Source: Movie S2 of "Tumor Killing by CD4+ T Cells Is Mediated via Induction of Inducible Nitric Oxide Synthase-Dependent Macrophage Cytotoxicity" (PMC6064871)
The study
The authors use a mouse model of multiple myeloma (MOPC315, a BALB/c plasmacytoma line) to study how macrophages, which can be activated by CD4+ T cells, act on tumour cells. No T cells are listed in this culture; the macrophages were activated with IFN-γ and LPS instead.

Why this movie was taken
It is live imaging of a co-culture in which macrophages are confined to one part of the field. Mouse peritoneal macrophages are labelled with CFSE (green) and lie in the lower part of the field; MOPC315 cells are the round, unlabelled suspension cells seen in transmitted light. Propidium iodide (red) marks dying cells. Single panel, one image every 10 min, printed clock from 00:10 to 17:00 (h:min). The file repeats some frames. No scale bar is given. The methods describe a confocal microscope with a 20× objective, 37°C and 5% CO2, and tumour cells overlaid in Matrigel; it is not certain that every detail applies to this movie. A companion movie shows non-activated macrophages.

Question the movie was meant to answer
Do tumour cells die in the presence of activated macrophages, and if so when, and where relative to the macrophages?

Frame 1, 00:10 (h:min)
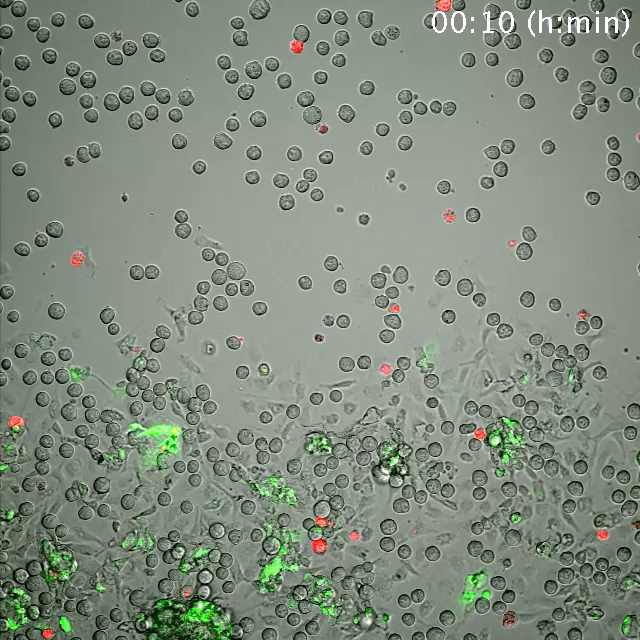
Two cell populations share this dish. MOPC315 myeloma cells are round, non-adherent plasma-cell tumour cells that normally keep growing and dividing in suspension. They occupy the whole field, while the peritoneal macrophages are confined to the lower part, where CFSE marks bright clumps and flattened, elongated cells spread over the substrate around them. Many of these spread cells carry little or no CFSE, so they are probably weakly labelled macrophages or other adherent peritoneal cells, and CFSE alone may understate the macrophage territory.

In other work, IFN-γ and LPS together push macrophages into an inflammatory state, inducing iNOS and hence nitric oxide, along with TNF. Such cells can kill by contact, by engulfment or by diffusible products. The macrophage-free region therefore works as an internal comparison: contact killing should stay beside macrophages, whereas a diffusible product could reach farther.

At this point nearly all tumour cells are intact, with smooth outlines and no propidium iodide, even those touching macrophage clumps. The dye enters only once the plasma membrane fails, so cells already committed to die could still look healthy. The few positive cells and shrunken fragments lie in both regions, and probably represent background death in the culture or from handling.

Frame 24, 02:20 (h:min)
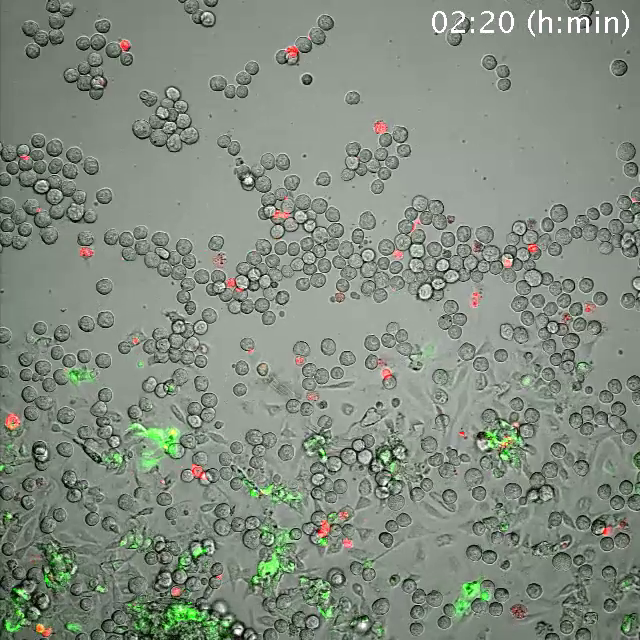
The tumour cells are being redistributed rather than killed. In the macrophage-free region the evenly scattered myeloma cells collect into chains and clusters, and a crowded band forms just outside the macrophage border, where some cells stack above others. The area covered by cells in the band about triples, most of it by 01:30, while the region beyond loses far less, so many band cells probably settled from above or drifted in from outside the field. MOPC315 cells are non-adherent, and at least one propidium-iodide-positive cell travelled toward the border as its live neighbours did, so passive drift or settling, plus cell-cell sticking, is more likely than chemotaxis. Macrophages stay put, and tumour cells among them rearrange less, perhaps because the adherent layer holds them.

Nearly all tumour cells still exclude propidium iodide in both regions, so crowding or contact has not yet produced a wave of death. Some dye now overlaps a CFSE-bright clump, which could be a captured dead cell or a dying macrophage. Because cells are moving between areas, later counts of death by distance must allow for where each cell came from.

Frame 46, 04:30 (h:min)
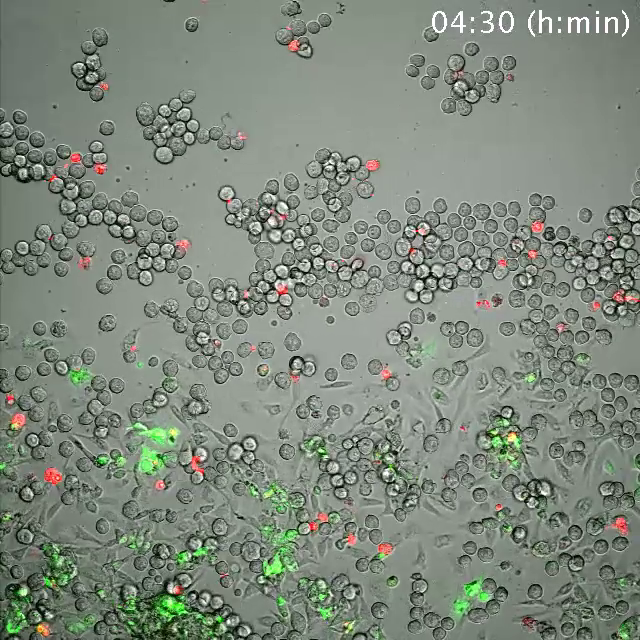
The myeloma cells are still mainly sticking together and packing, with no wave of death yet. The band outside the macrophage border thickens and gains more overlapping cells. Neighbouring groups move differently: one distant cluster barely shifts, while another moves in toward the band, carrying the propidium-iodide-positive cell at its edge. That fits cell-cell adhesion combined with uneven passive drift better than uniform flow. Dead cells ride along too, so some signal in the macrophage-free region has arrived there rather than appeared there.

The first hint of damage is subtle. At the macrophage edge, a smooth tumour cell becomes coarsely lobulated within about half an hour yet stays dye-negative, which resembles apoptotic blebbing before membrane failure. A few positive cells also appear among the macrophages, too few to separate killing from background. A spindle-shaped adherent cell at the border keeps a dye-positive speck while changing shape, possibly a phagocyte holding debris; engulfment itself is not resolved.

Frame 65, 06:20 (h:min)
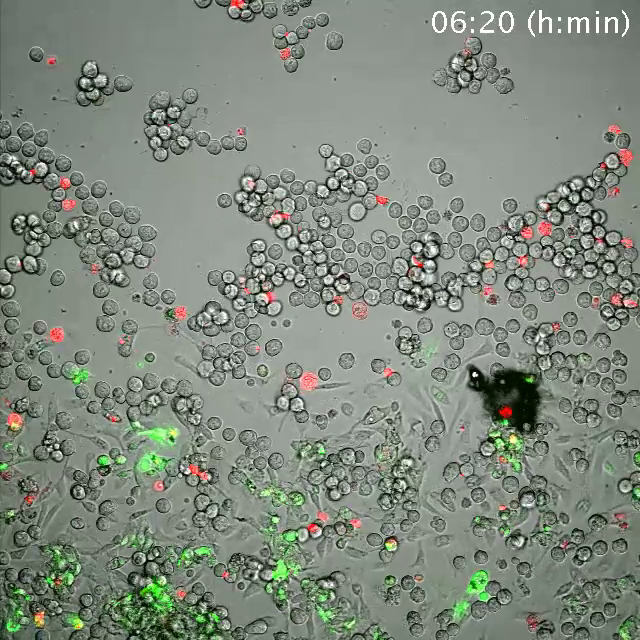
Individual myeloma cells are now dying beside the macrophage border, but most tumour cells still exclude propidium iodide. At the band's macrophage-facing edge, a cell already pale, enlarged and granular at 04:30 shows faint dye from about 04:40 and then fills only slowly, still brightening at 06:20. Its membrane therefore probably leaks gradually before it fails outright. It swelled before staining and did not become lobulated, which looks more like a lytic death than the blebbing suspected earlier, so two kinds of damage may coexist. A similar swollen positive cell appears among spread cells at the border at 05:50, already stained where none lay 10 min before, so drift or settling could have brought it there. Beside a weakly CFSE-labelled cell, a small tumour group becomes lobulated, possibly an earlier stage.

The cells keep aggregating, but part of the band now bends away from the macrophages, which further weakens chemotaxis. A dark mass, probably debris, drifts in between 05:40 and 05:50, showing that loose material is mobile; it hides the border beneath, so its propidium iodide spot, seen from 06:10, cannot be assigned to killing.

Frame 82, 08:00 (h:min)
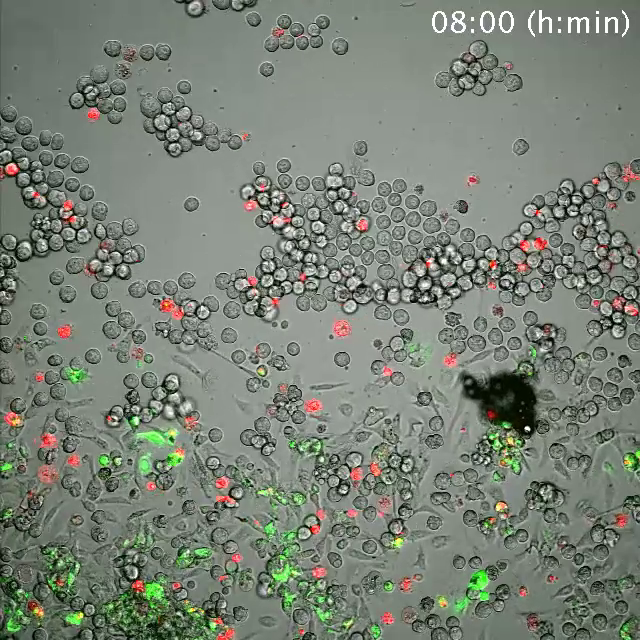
Myeloma cell death is now rising within the macrophage territory, where new propidium-iodide-positive round cells appear among the spread and CFSE-labelled cells, several of them in small groups. The dye-positive area there more than doubles after 06:20, while in the outer band it grows by only about a tenth. Tumour cells here drift less than those outside, so this gain is unlikely to be mostly import, although some positive cells could be macrophages. Most cells in the distant clusters still exclude dye, but at least two become granular and faintly stained, so death is not confined to macrophage contact.

This bias toward macrophages fits contact killing, or a product such as nitric oxide that is most concentrated near its source; the movie cannot separate them. At the border, more tumour cells turn coarse and lobulated, and one group picks up traces of dye. The swollen positive cells seen earlier do not visibly collapse: they keep their size and stain more strongly, probably as more dye reaches their nucleic acids. The lobulated group beside the weakly labelled cell stays dye-negative and looks smoother, so overlap may have mimicked blebbing there.

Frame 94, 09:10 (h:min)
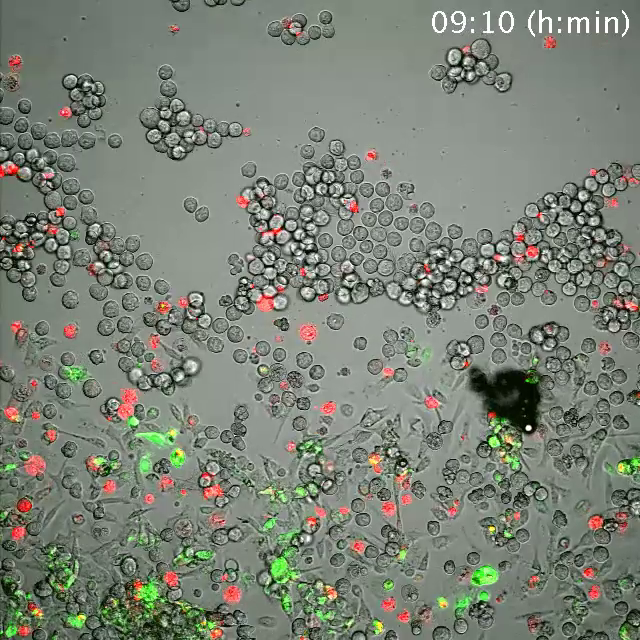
Myeloma cells are now losing membrane integrity faster among the macrophages, where positive bodies have become more numerous, while most of the outer band still excludes dye. Beside a CFSE-bright round cell at the border, tumour cells that were almost dye-free at 08:40 give way within 10 min to two large, pale propidium-iodide-filled bodies, which remain at 09:10. Such swelling fits a lytic end stage, either primary or following apoptosis. A nearby smooth, dye-negative group drifts away from the border, so proximity alone does not decide when a cell dies. Another swollen corpse within the territory stays large for the whole interval, so collapse is not an early step.

Death also reaches the band's macrophage-facing edge, where a large positive cell appears. Far away, the two faintly stained granular cells leave their cluster together and one brightens, so it was genuinely dying there. This could be background death or a diffusible product such as nitric oxide. Some CFSE-labelled cells round up, one carrying propidium iodide signal; uptake of debris and macrophage injury are both possible.

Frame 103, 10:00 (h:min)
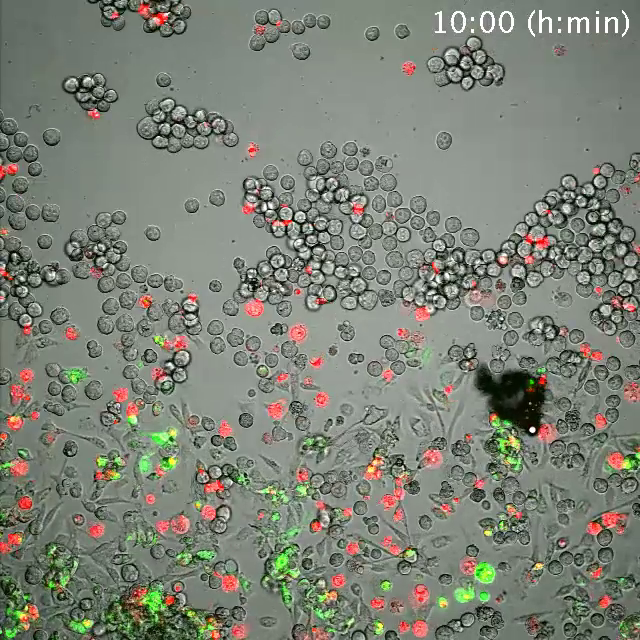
Myeloma cell death continues to climb among the macrophages. One granular, faintly stained cell there fills with propidium iodide almost in place over about 30 min, showing that this death is local rather than carried in. A rounded group of tumour cells at the border excludes dye throughout, so killing remains uneven even between near neighbours.

More swollen positive bodies now line the band's macrophage-facing edge, while its interior and far side mostly stay intact. This gradient fits short-range killing, by contact or a product such as nitric oxide that weakens with distance. A distant cluster containing positive cells drifts into view, so its signal is not new death here.

The pale pair beside the CFSE-bright border cell shrinks and separates, one body coming to overlap that cell; uptake is possible but unproven. Elsewhere a CFSE-bright cell becomes more rounded, with bright round bodies beside it, possibly reflecting detachment or macrophage injury.

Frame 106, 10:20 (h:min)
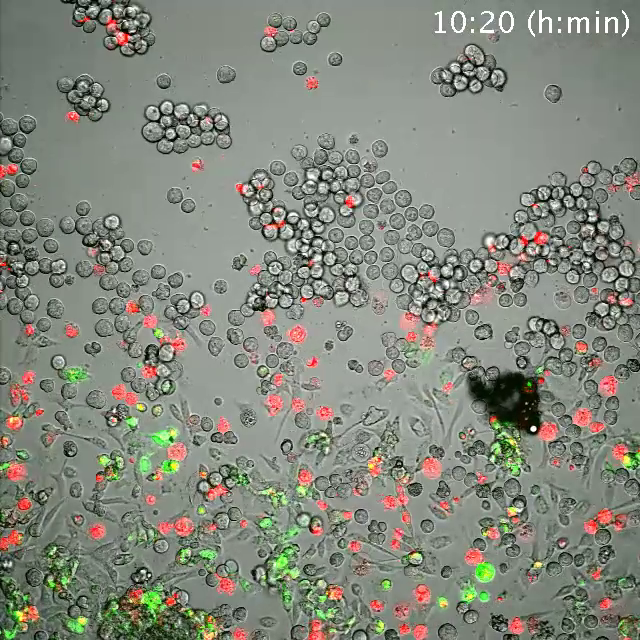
Myeloma cells among the macrophages keep crossing from early damage to membrane failure, and the last step can be fast. In a coarse, lobulated group near spread cells beside the debris, a cell with little or no dye at 10:00 is pale and granular at 10:10 and filled with propidium iodide by 10:20. Another faintly stained cell nearby brightens by 10:10. The shape change before dye entry fits apoptosis ending in secondary membrane rupture, though a primary lytic death is not excluded. A cell beside small CFSE-labelled bodies gains dye more slowly, so neighbours are not synchronised.

At the band's macrophage-facing edge, a granular cell stains faintly and more swollen positive bodies gather, while most cells deeper in the band stay dye-negative. This extends the short-range gradient without separating contact from a locally concentrated product. Farther out, isolated dead cells drift quickly past intact clusters, so their positions do not mark where they died. The spread cells largely persist, and no engulfment is resolved.

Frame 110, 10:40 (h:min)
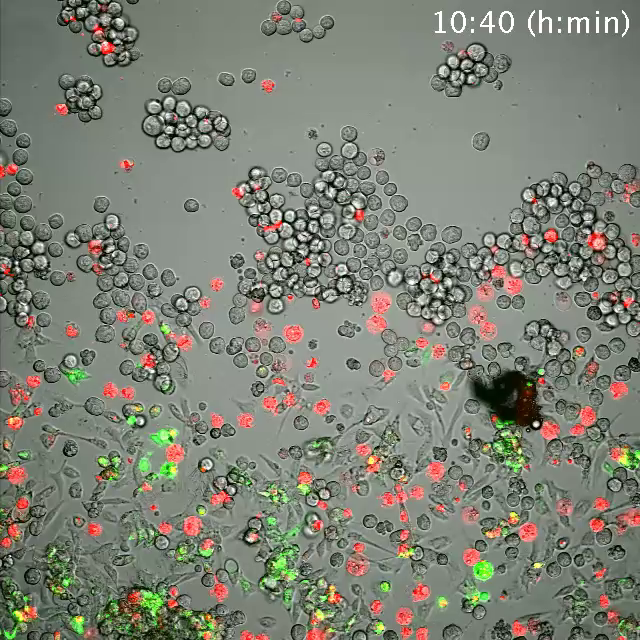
Myeloma cells keep completing the sequence from coarse, granular body to membrane failure. Among the spread cells, one granular cell that excluded propidium iodide at 10:20 is faintly stained at 10:30 and filled by 10:40, almost in place. At least one already faintly stained neighbour also fills locally. A coherent group above the debris turns from smooth to coarse and lobulated within 20 min while still excluding dye. This probably marks the earlier, apoptosis-like stage, although overlap could exaggerate it.

At the band's macrophage-facing edge, a pale granular cell becomes a large positive body. Other swollen corpses come into clearer view there, so not all are new deaths. A cell inside the stacked band also appears to go from faint to bright staining in about 10 min, so the interior is not wholly spared. That leaves room for a diffusible product such as nitric oxide as well as background death. Most distant clustered cells still exclude dye, keeping the bias toward macrophages.

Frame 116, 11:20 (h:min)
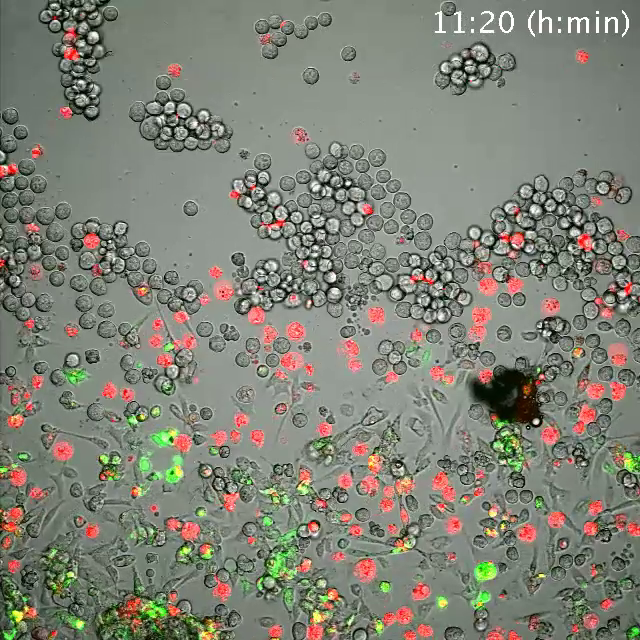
Myeloma cells among the macrophages keep moving from altered shape to membrane failure. Beside the spread cells, a dark, lobulated cell that excluded propidium iodide at 10:40 is faintly stained at 11:00 and becomes a large positive body by 11:20, nearly in place. Another, already faint and granular near the border, swells within about 10 min and then stains more fully. This order fits apoptosis followed by secondary lysis.

At the band's macrophage-facing edge, a coarse, lobulated group breaks into small, mostly dye-negative bodies. These resemble apoptotic bodies, whose membranes can stay sealed, so propidium iodide probably undercounts deaths. The lobulated group above the debris still excludes dye, so the delay before membrane failure varies.

Several swollen corpses at this edge shift into the gap before the macrophages, so their positions are not fixed death sites. Distant clusters remain mostly intact, and two join while carrying dead cells, preserving the macrophage-side bias.

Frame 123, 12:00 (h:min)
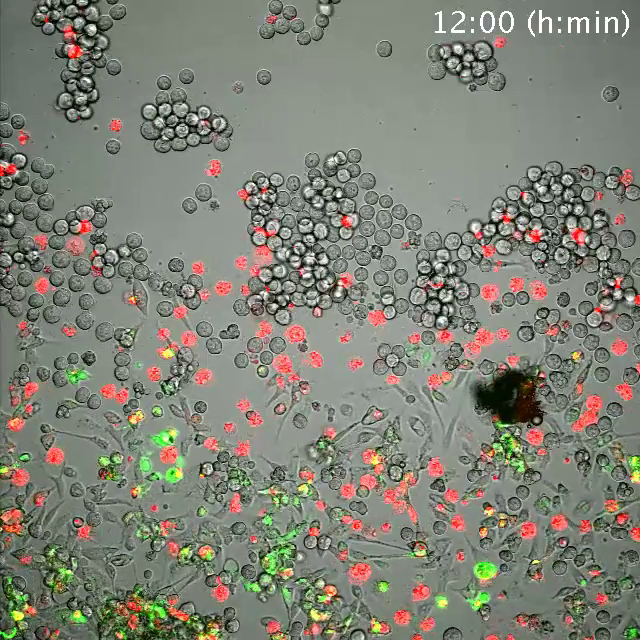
Myeloma cell death now gains ground mainly outside the macrophage territory. Among the macrophages and at the border the dye-positive area has stopped growing, while in the outer band it rises by more than two fifths; drifting corpses may contribute. The territory may be running short of susceptible cells, although many there still exclude dye.

Near the border, cells still move from altered shape to membrane failure. The coarse group above the debris, which had excluded propidium iodide for more than an hour, loosens into granular bodies by 11:50, and some stain by 12:00. This supports the earlier reading that its lobulation was a pre-lytic, apoptosis-like stage rather than overlap, and shows how late the dye reports death. A smooth tumour cell beside the debris turns lobulated by 11:50, still dye-negative, so new cells are still entering this stage.

Most cells in distant clusters still exclude dye, though one cluster gains faint staining, which could be local death or an attached drifter. As the band shifts, a thin adherent cell becomes visible close beneath it; if it is a macrophage, some outer deaths lie nearer to effectors than CFSE suggests. Another spread cell now overlaps dye signal, leaving debris uptake and its own injury both possible.

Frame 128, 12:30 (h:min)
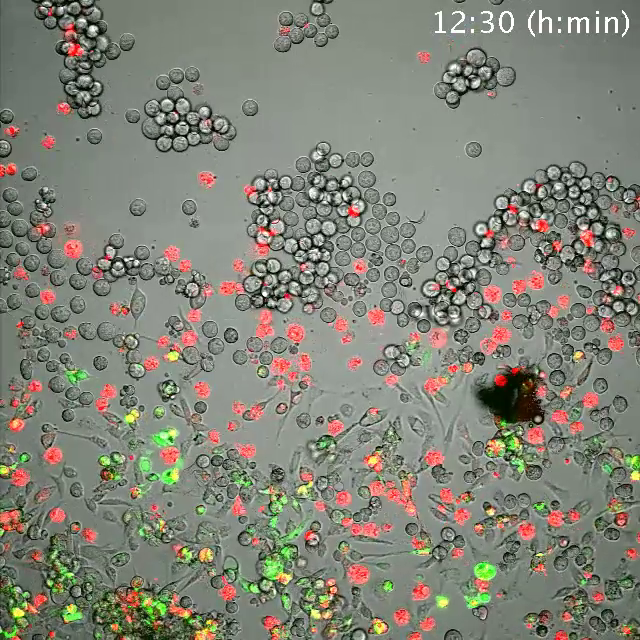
Few myeloma cells newly lose membrane integrity in this half hour: the number of dye-positive bodies hardly changes, so the first wave of killing among the macrophages has levelled off. At the band's macrophage-facing edge, a body with barely detectable propidium iodide at 12:20 is pale and swollen by 12:30. Out-of-focus stacking may exaggerate its pallor, but the sequence resembles the earlier lytic end stages. A pale, swollen body in another part of the band stains more strongly over the interval, probably as more dye reaches its nucleic acids.

Brightly positive compact bodies appear on the debris at 12:20 and remain, one shifting farther over it by 12:30. They could be recently lysed tumour cells from the lobulated group or corpses that drifted there. Nearby, a fused-looking patch of positive cells separates into individual bodies, so this is rearrangement rather than extra death.

A rosette of tumour cells at the border still largely excludes dye, as do most distant clusters. Positive material rounds up more clearly in the CFSE-labelled clump beneath the debris, but uptake and macrophage injury remain indistinguishable.

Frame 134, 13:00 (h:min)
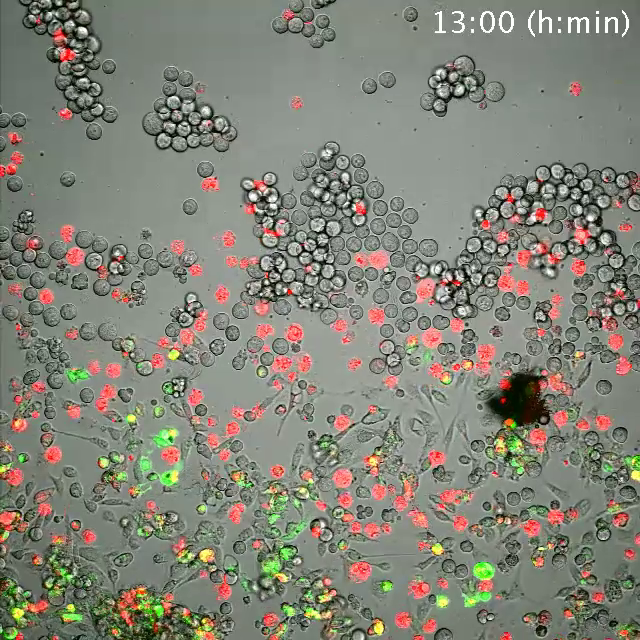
Membrane failure now reaches further into the outer myeloma band. A pale, swollen, propidium-iodide-positive body appears beside its stacked cells by 12:40, and another appears by 12:50 among the flatter, mostly intact cells between two stacks, next to an already positive cell. Both remain at 13:00. Their swelling matches earlier lytic end stages, but their precursors are not clearly traceable in the shifting band, so drift or a change in stacking could have exposed one. If they died there, a diffusible product such as nitric oxide is a plausible cause, though inconspicuous adherent cells or background death could also contribute.

The border rosette that had excluded dye loosens, and faint signal overlaps one of its cells by 13:00. Nearby, CFSE and propidium iodide signals come together in a compact, rounded body where a more irregular doubly positive cell lay. That could be an injured macrophage or one carrying debris; engulfment is unresolved. Distant clusters stay largely dye-negative, so the macrophage-side bias persists.

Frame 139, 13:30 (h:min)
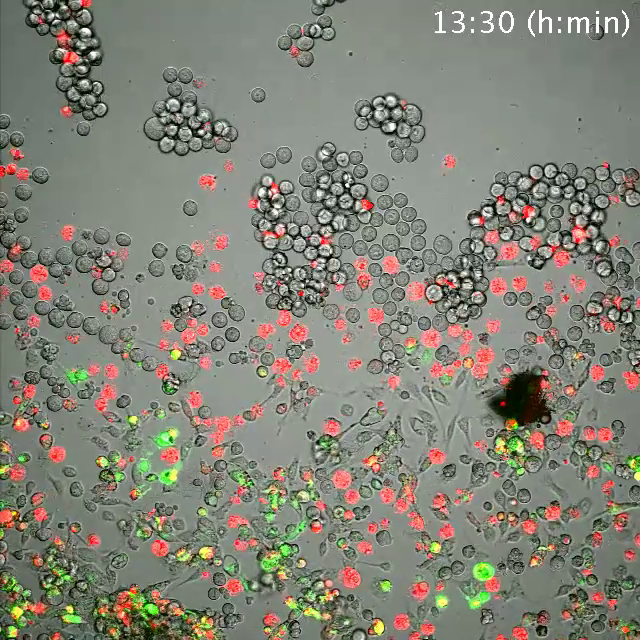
Myeloma cells are again crossing to membrane failure: dye-positive bodies rise by about a tenth in 30 min, most of the gain among the macrophages and smaller gains at the border and in the outer band. Several appear where no dye lay nearby 10 min earlier, although crowding and drift prevent following each one back to a live cell.

More cells are also entering the pre-lytic stage. At the band's macrophage-facing edge, a cell that looked smooth at 13:00 is coarse and lobulated by 13:30, still excluding propidium iodide. Within the macrophage territory, an isolated lobulated cell excludes dye from 13:10 to 13:30. Dye therefore still lags behind the death programme.

As the arched stack of the outer band shifts, a thin process shows beneath it, with positive tumour bodies nearby. This supports the earlier suspicion that inconspicuous adherent cells, possibly macrophages, reach under the band, so deaths there need not require a far-diffusing product.

A dye-positive speck on an elongated spread cell lies beside it by 13:30, favouring surface attachment over ingestion. Distant clusters stay mostly dye-negative even while one travels quickly, so they remain the spared population.

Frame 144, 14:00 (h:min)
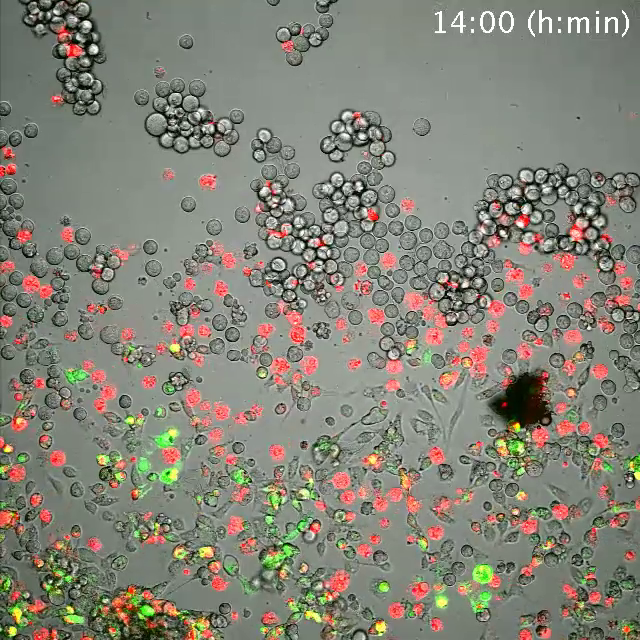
Myeloma cells near the macrophages keep dying, but the clearest change is in how live cells and corpses are arranged. A mostly dye-negative distant cluster drifts onto the central band and is in contact with it from 13:50, while a chain of cells extending from the band nearly meets a second cluster. Intact cells are therefore still being brought toward the killing zone, and the band's surviving fraction is partly replenished from outside.

At the band's macrophage-facing edge, coarse, lobulated tumour cells stand free by 14:00 while still excluding propidium iodide, so the pre-lytic stage continues. Some were probably stacked earlier, so their shape may not be new. Above the debris, a large positive body appears by 14:00 near granular cells. Local lysis is likely, but its precursor cannot be traced securely.

The arched stack pulls away from the border, leaving swollen corpses spread across the gap. Loss of adhesion by dying cells could contribute, though drift alone would suffice. The spread cells largely persist beside these corpses without resolved engulfment, so clearance appears to lag behind killing.

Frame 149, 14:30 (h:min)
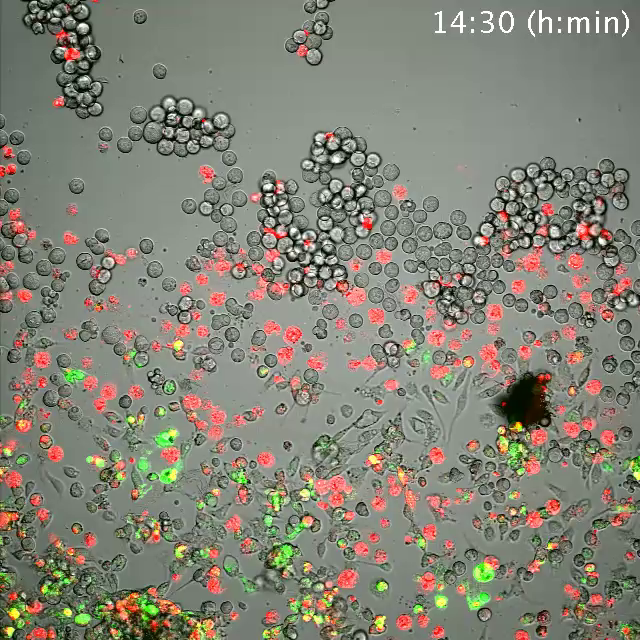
Myeloma cells show no fresh wave of membrane failure. The clearest biological information comes from bodies already damaged at the macrophage border. A coarse, lobulated tumour cell below the central band excludes propidium iodide throughout, again showing how long the pre-lytic stage can last. Beside the thin spread cells near the debris, a body carrying both CFSE and propidium iodide resolves by 14:30 into a positive corpse with a small CFSE-labelled piece next to it. Overlap or surface attachment therefore explains that double signal better than a macrophage with engulfed debris, and other double-positive bodies need the same caution.

A large, pale corpse becomes clear at the band's macrophage-facing edge, but the shifting stack could have uncovered it. Deeper among the macrophages, positive bodies gather into a tight group, mostly by movement.

The cluster that reached the central band stays attached, so live cells have been added there. The chain toward the second cluster comes close enough to touch it but loosens, leaving smooth, dye-negative cells in the gap. Replenishment is thus piecemeal, and the outer tumour cells remain largely spared.

